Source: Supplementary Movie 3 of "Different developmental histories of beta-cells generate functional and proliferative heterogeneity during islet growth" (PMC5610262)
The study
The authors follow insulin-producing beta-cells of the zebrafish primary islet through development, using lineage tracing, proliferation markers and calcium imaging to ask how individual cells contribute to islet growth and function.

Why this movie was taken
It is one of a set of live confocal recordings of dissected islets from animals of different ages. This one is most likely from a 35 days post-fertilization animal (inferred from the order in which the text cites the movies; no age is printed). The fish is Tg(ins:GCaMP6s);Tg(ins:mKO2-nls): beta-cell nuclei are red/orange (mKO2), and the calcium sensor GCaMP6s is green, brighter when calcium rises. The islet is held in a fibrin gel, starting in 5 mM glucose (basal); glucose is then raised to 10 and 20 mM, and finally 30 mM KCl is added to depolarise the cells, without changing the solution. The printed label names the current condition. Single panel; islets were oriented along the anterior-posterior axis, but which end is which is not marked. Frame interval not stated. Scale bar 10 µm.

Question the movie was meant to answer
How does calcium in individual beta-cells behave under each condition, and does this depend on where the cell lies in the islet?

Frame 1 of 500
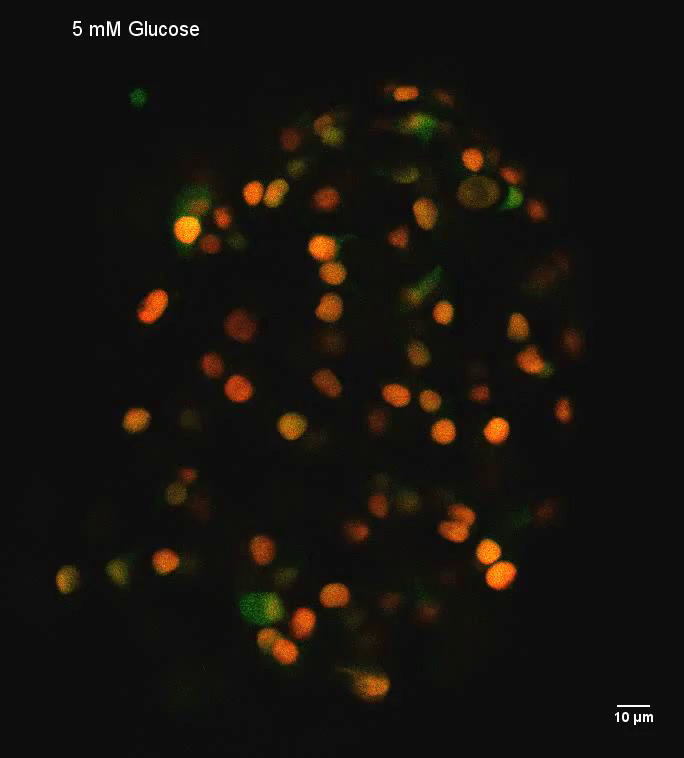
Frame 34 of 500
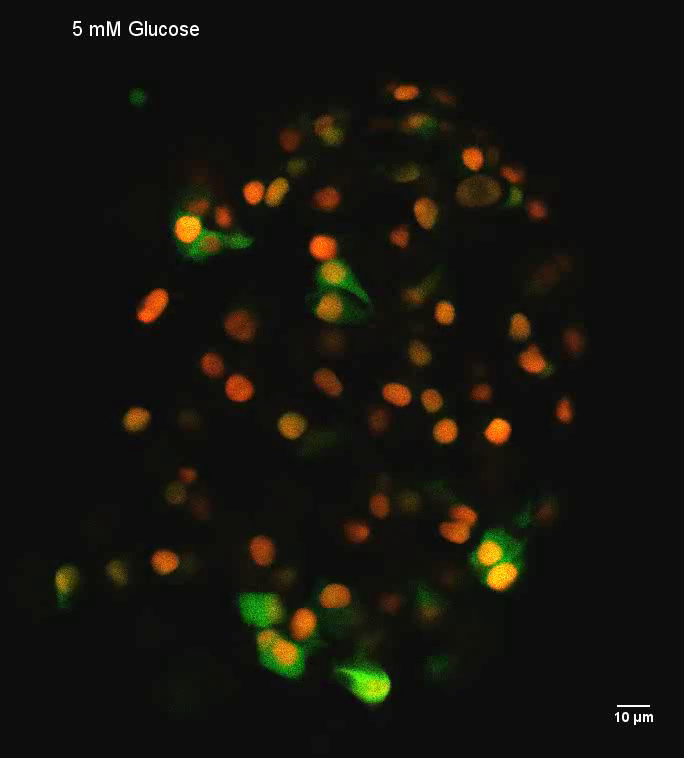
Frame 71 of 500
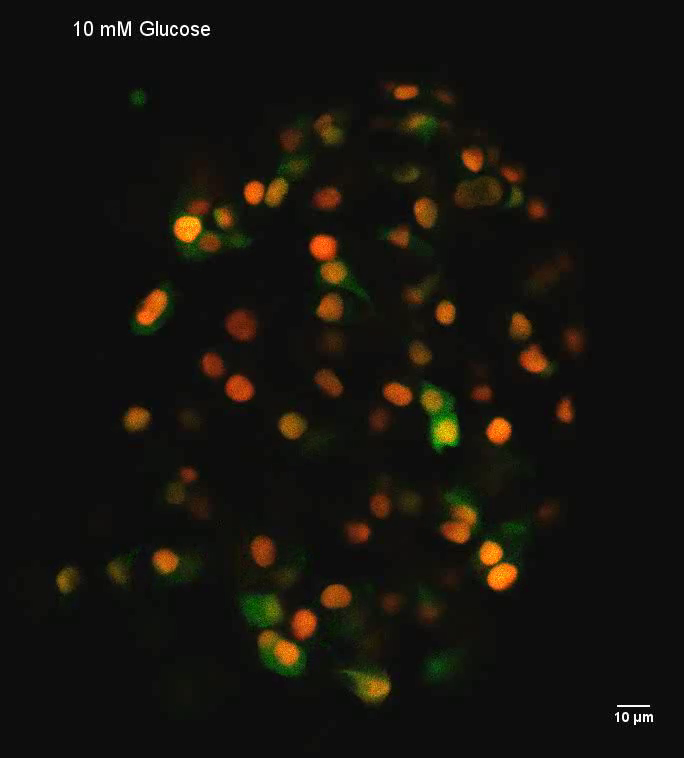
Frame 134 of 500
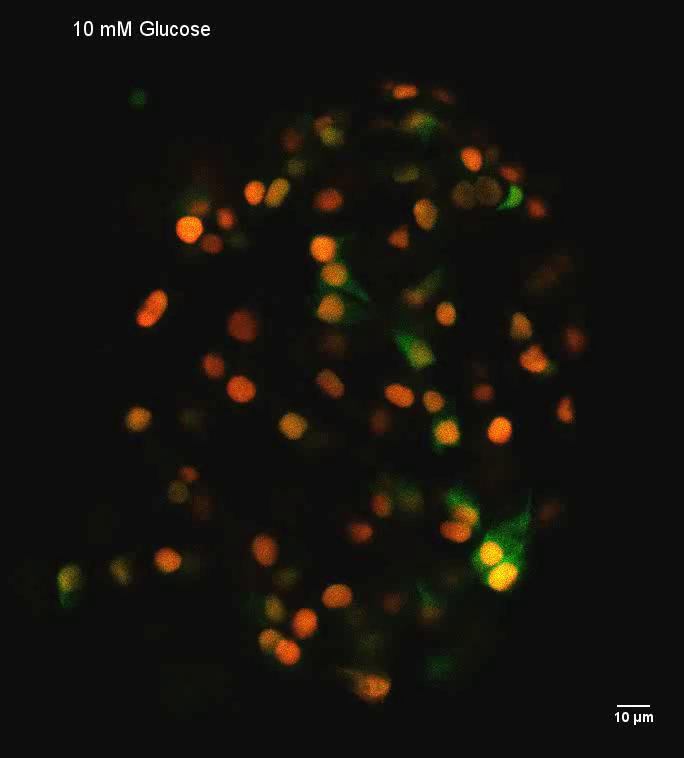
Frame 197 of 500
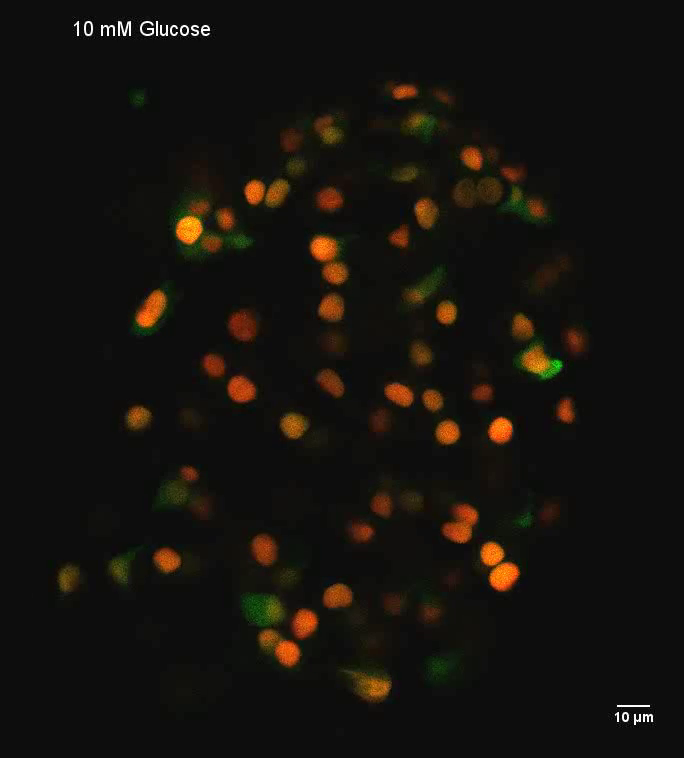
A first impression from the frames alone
A beta-cell in a dissected islet pinches in two while calcium is recorded. Seen: one oval body with dim, even mKO2 lengthens, its waist narrows, and from about frame 160 two round bodies of similar size lie side by side. Earlier measurement in the notes found total mKO2 nearly constant through most of the pinching, which argues against a second nucleus drifting into focus. Established: a nuclear reporter spreads through the cell once the envelope breaks down. Inference: this is cytokinesis of a beta-cell, with calcium behaviour available before, during and after division. No calcium rise is seen in it during furrowing or in any glucose step.

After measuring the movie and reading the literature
A beta-cell divides during islet calcium imaging
One insulin-producing cell in a dissected zebrafish islet splits into two during the recording, shows no measurable whole-cell calcium rise while it splits or when glucose is raised, and its two halves then brighten together during the late potassium response.

What cannot be tested comes first: there is no chromatin marker, membrane marker or z-stack, and the count is one cell in one movie. Within that limit, the first reader is right that a cell divides.

At frame 1 the body near the anterior margin is a single rounded cell, about 12.7 by 9.2 um, with dim mKO2 filling its outline instead of a bright nucleus. Averaging shows two brighter poles and a depleted middle. It lengthens, a notch appears at about frames 31-60, solidity falls from 0.97 to 0.75 by frame 101, and two similar lobes with a dark line between them are present by about 120-160. Neighbouring nuclei keep their shape, drift is at most 2.3 px and no frames repeat. Using the Fig. 4b time bar, furrowing takes about 3-4 minutes (inferred).

Some measurements go against a clean story. Total red falls by 10% during furrowing and by about a third later. The pair shortens after frame 340 and its partition softens. Abscission is not visible. Red shifts inward in both daughters late on, which may be nuclear re-import, but the contrast stays far below that of interphase cells. I put cytokinesis at about 93%, above cells shifting through focus or a dying cell.

The calcium statement holds for whole-cell signal. The body's largest excursion in frames 1-440 is 1.1 grey levels, or about 3 in smaller regions, against 32 in the touching cell. Of 60 other nuclei scored, only 3 are as quiet by a cut-off of 5, two of them among 18 anterior-cap cells. The silence is therefore uncommon but not unique, and its cause is untested: a glucose-unresponsive young cell explains it as well as mitosis does.

The reader did not mention the end. In KCl both daughters rise about 3.5-fold, half-rising at frames 490 and 491, later than 14 of 15 late-rising cap neighbours. A dark gap beside them stays dark, so spill-over does not explain it. This suggests living, responsive daughters, though the rise has not peaked when the movie ends.

No other division was found in three comparable movies; the fourth lacks mKO2. The paper prints the cell unmarked in Fig. 4b and I found no comment on it; Figs 3, 4, 6 and Supplementary Fig. 20 were viewed. About 2% of beta-cells cycle at this age, so a division is expected. The nearest opened work is calcium channels and local fluxes in dividing neuroendocrine lines. What is left as new is one worked example.

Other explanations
1. Two pre-existing cells sliding apart or moving through focus (about 4%). For: single plane, late red loss, the pair closing up again after frame 340. Against: one smooth convex outline at frame 1 (solidity 0.97), diffuse mKO2 with no nucleus, symmetrical notch, fixed centroid, stable neighbours.
2. Dying or fragmenting cell (about 2%). For: rounded, dim, unresponsive to glucose, and a late green rise that has not peaked by frame 500, as terminal calcium overload would look. Against: two equal smooth lobes, no blebs, low resting green for about 17 min, rise within the cap's KCl sweep.
3. Binucleate interphase cell from frame 1 (<1%): the outline itself pinches and no nuclear boundary is seen.
4. Drift, compression or splicing (<1%): checks.
For the KCl rise: spill from bright neighbours affects its onset (the right daughter's threshold crossing at 462 is not trusted) but not a 3.5-fold rise with a dark gap kept.
For the glucose silence: a glucose-unresponsive young anterior cell irrespective of mitosis, as 2 of 18 cap neighbours show.

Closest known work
Nearest opened: PMC2814229 (passages). Dividing AtT-20 neuroendocrine cells: CaV1.2/1.3 at spindle or midbody, local Fluo-4 fluxes at mid-spindle zone and midbody; CaV1.3 at the midbody of INS-1 beta cells. Same: calcium in a dividing endocrine cell. Differs: cell lines, local fluxes; here one cell in an intact islet, whole-cell signal, glucose and KCl steps. Local fluxes would be below this movie's reach, so no contradiction. LEFT AS NEW: one example of a dividing islet beta-cell followed through a glucose ramp and KCl.
PMC5610262 (opened): source; measures proliferation and calcium in separate preparations.
PMC5943033 (passages opened): same group, FUCCI and GCaMP6s in separate fish.
PMC5797102 (opened, keyword search empty; abstract): replication makes beta-cells immature; mouse, population level.
PMC9007585, PMC11464004: abstracts only, not opened.
Nine searches found no paper following one beta-cell's calcium through division; titles and abstracts of open papers only.

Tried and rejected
Waist width by fixed threshold: unreliable after frame 45, because the middle falls below threshold. Calcium rise at furrowing: not found. "Interphase anterior neighbours are silent too" as a general statement: rejected by a check (only 2 of 37, and both reach 4-5 on the cut-off). Mitosis as cause of the silence: untested at n = 1. Small green/red shift of 10-15% at frames 301-350: treated as haze because it extends outside the left daughter (inference, not proved). Right-before-left KCl onset (462 against 475): spill-over. Two time-calibration ROIs in a check missed the cell. Label-change detection failed, so condition boundaries come from the printed sheets. Ring ROIs in a check mix adjacent cells' cytoplasm, which may inflate activity and undercount silent cells. Second dividing cell here or elsewhere: none found.

